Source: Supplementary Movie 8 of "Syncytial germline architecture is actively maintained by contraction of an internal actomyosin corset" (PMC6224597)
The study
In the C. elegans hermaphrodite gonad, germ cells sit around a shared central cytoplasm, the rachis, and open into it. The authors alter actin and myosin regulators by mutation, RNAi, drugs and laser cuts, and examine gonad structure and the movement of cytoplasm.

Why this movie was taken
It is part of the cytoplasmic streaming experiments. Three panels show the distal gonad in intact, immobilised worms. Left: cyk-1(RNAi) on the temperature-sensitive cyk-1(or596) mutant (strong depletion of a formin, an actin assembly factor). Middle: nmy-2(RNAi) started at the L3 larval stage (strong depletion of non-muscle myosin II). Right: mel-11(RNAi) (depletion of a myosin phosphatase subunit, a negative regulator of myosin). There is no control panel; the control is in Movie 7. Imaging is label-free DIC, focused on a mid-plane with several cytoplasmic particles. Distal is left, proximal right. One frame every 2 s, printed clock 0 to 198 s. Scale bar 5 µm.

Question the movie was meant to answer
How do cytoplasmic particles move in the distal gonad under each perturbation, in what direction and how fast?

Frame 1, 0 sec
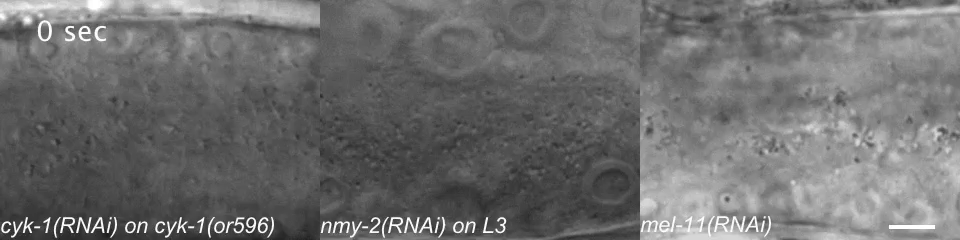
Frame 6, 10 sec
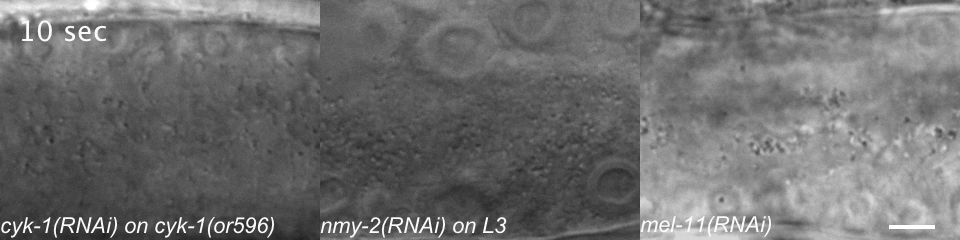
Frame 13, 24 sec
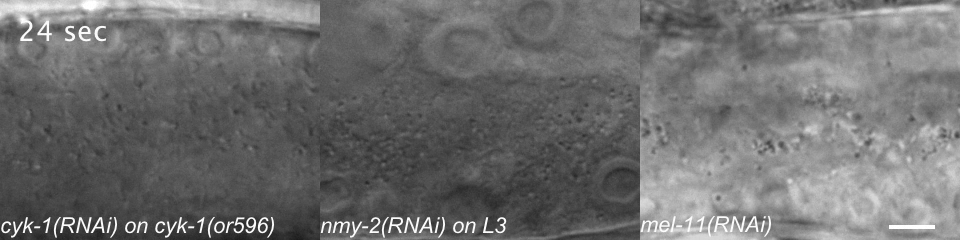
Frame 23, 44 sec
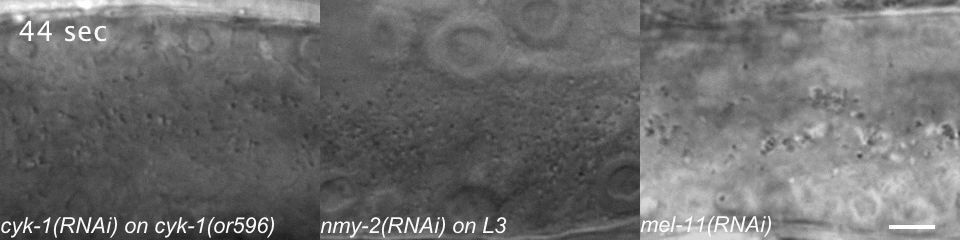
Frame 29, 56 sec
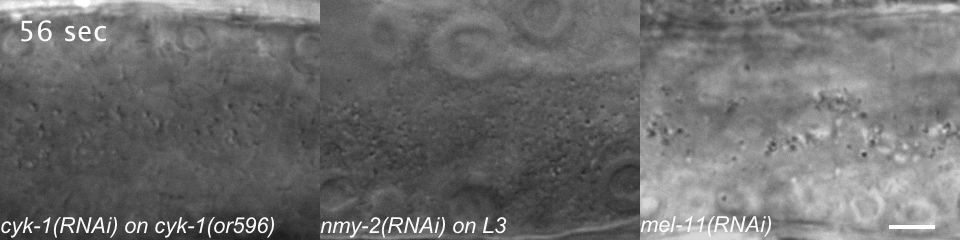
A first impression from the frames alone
A single unclumped granule travels at close to control speed while neighbouring clumps barely move. Seen: from about 4 to 62 s this granule moves steadily, obliquely and proximally, roughly 2.5 to 3 µm in the field by eye from the close-up. A faint, nearly fixed particle in the granule-free layer shifts only about 0.6 to 0.7 µm, mostly recovery from the opening lurch. The net gain is about 2 µm in about 58 s, near the control's 2.4 µm/min. Over most of the same time the distinct granule beside the upper clump gains only a few tenths of a micron on that particle. The lone granule's path bends into the strip, and it becomes indistinguishable from the proximal clump by about 66 s. Inference: the fluid may stream at near-normal speed in places while clumps are held or too large for the narrowed channel, so clump tracking would underestimate flow. Alternatively the granule was drawn or carried toward the clump, which would show how clumps grow. The notes' mean of 0.5 to 0.7 µm/min hides this spread.

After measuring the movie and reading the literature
One speck briefly outruns its slow neighbours
In one worm gonad with over-active myosin, a single speck really does move faster than nearby clumps for under a minute, but single specks as a group move no faster than clumps, and the overall flow stays about five times slower than in the control movie.

What cannot be tested comes first: whether the fluid itself moves at normal speed. That needs inert tracers and more mel-11(RNAi) gonads, and the paper's movies hold one. The part that can be tested, whether single granules outpace clumps, came out against the idea.

The sighting is real but narrow. In this gonad, where myosin is over-active and streaming slow, one dark granule is a single object from frame 3 to frame 29. Relative to germ nuclei, which themselves drift almost a micron, it gains 1.38 µm along the gonad and 1.06 µm across it in 52 s, while the ring-like and upper clusters gain essentially nothing. It is 1 of 17 distinct isolated tracks to reach 1.5 µm/min in that period.

Three details change. The granule creeps at 0.7 µm/min and then bursts obliquely at 3.9 µm/min from frame 18. It is not seen to join the clump; its contrast collapses some 2.7 µm from the tracked part of it, probably by leaving focus. And its axial speed, 1.6 µm/min, lies below the control median of about 2.1, though within the control range.

If free granules showed the true flow and clumps were held, isolated granules should be faster. They are not: 0.40 against 0.41 µm/min over all windows, with no effect of crowding once position is included, and no significant difference among distinct tracks, though clumped ones are few. The same tracker does recover fast flow in the control.

I first thought of a shared fast lane, because two fainter neighbours also advance about a micron. That reading is weak: later windows show no excess there, 3 of 3, and the neighbours do not share the transverse burst. A bright spot nearby makes a similar transverse jump at another time, so bursts are not peculiar to this granule. The best account is the fast tail of slow, irregular motion; what drives the burst is untested.

The source paper holds most of this. Its mean speed in mel-11 is 3.09 µm/min but net axial velocity only 0.45; Fig. 5a maps uneven vectors in what appears to be this same gonad; Fig. 4a shows a narrow, scalloped rachis in mel-11. What is left is one granule's path and a negative test of clump size. Interest is low.

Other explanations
1. Single granules report near-normal fluid flow while clumps are held: 0.05. It needs isolated granules to be faster as a class; that test came out against it. All windows: isolated 0.40, clumped 0.41 µm/min (156 and 67 overlapping 30 s tracks); crowding slope -0.002 per neighbour, 95% -0.052 to 0.037. Distinct tracks in four 52 s windows, isolated/clumped: 0.32/0.24, 0.45/0.62, 0.64/0.51, 0.34/0.23, no significant difference where tested, but clumped numbers are only 5, 8, 2 and 6. Partly for it: the four fastest early 30 s tracks are isolated, though at least two are the same granule. The decisive test, inert tracers, cannot be run.

2. Drawn or carried to the clump: 0.12. For: distance to the tracked clump falls 3.96 to 2.66 µm, and it speeds up as the clump changes shape. Against: no contact seen; one event (1 of 1, incomplete).

3. Wrong link, drift or twitch: 0.05. Against: forward-backward agreement and nuclear subtraction. Drift is still about 40% of the raw axial shift.

4. Oblique path from defocus: 0.03. Against: contrast stays 43-54 in frames 14-24, when much of the oblique path is made.

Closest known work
PMC6224597 (source; passages read, Figs 4 and 5 viewed) is the nearest. Same: low net velocity with much higher speed, and an uneven velocity map of what appears to be this gonad. Differs: no single-granule tracks and no comparison of clumps with single granules. Left as new: one granule's path, and the negative result that crowding does not predict speed in this gonad.
PMC8548275 (passages read): PIV of rachis flow and flux along the gonad; no mel-11 or granule-versus-clump comparison in those passages.
PMC10112912 (passages read): mel-11 constriction, cites the source for reduced streaming.
Wolke et al. 2007, cited by these papers, was not returned by the searches and not opened.

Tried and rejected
Rejected: speed depends on clumping; a first crude crowding proxy gave a weak positive link, crowded slightly faster. Rejected: drift explains the motion. Narrowed: my earlier fast-lane reading, since the lane test fails in later windows. Checked: two tracks near (906-913,148-152) with large transverse speed are not granules but the dark edge of a moving bright spot with low contrast; they count among the 17 isolated tracks in one case, which does not raise isolated axial speed (-0.07 µm/min). Control references drift unequally, 0.9 to 8.4 px over frames 10-97 (one template may be held by the printed label); using one nucleus alone gives 2.08 instead of 2.16 µm/min. Windows overlap in checks, so those track counts are not independent.

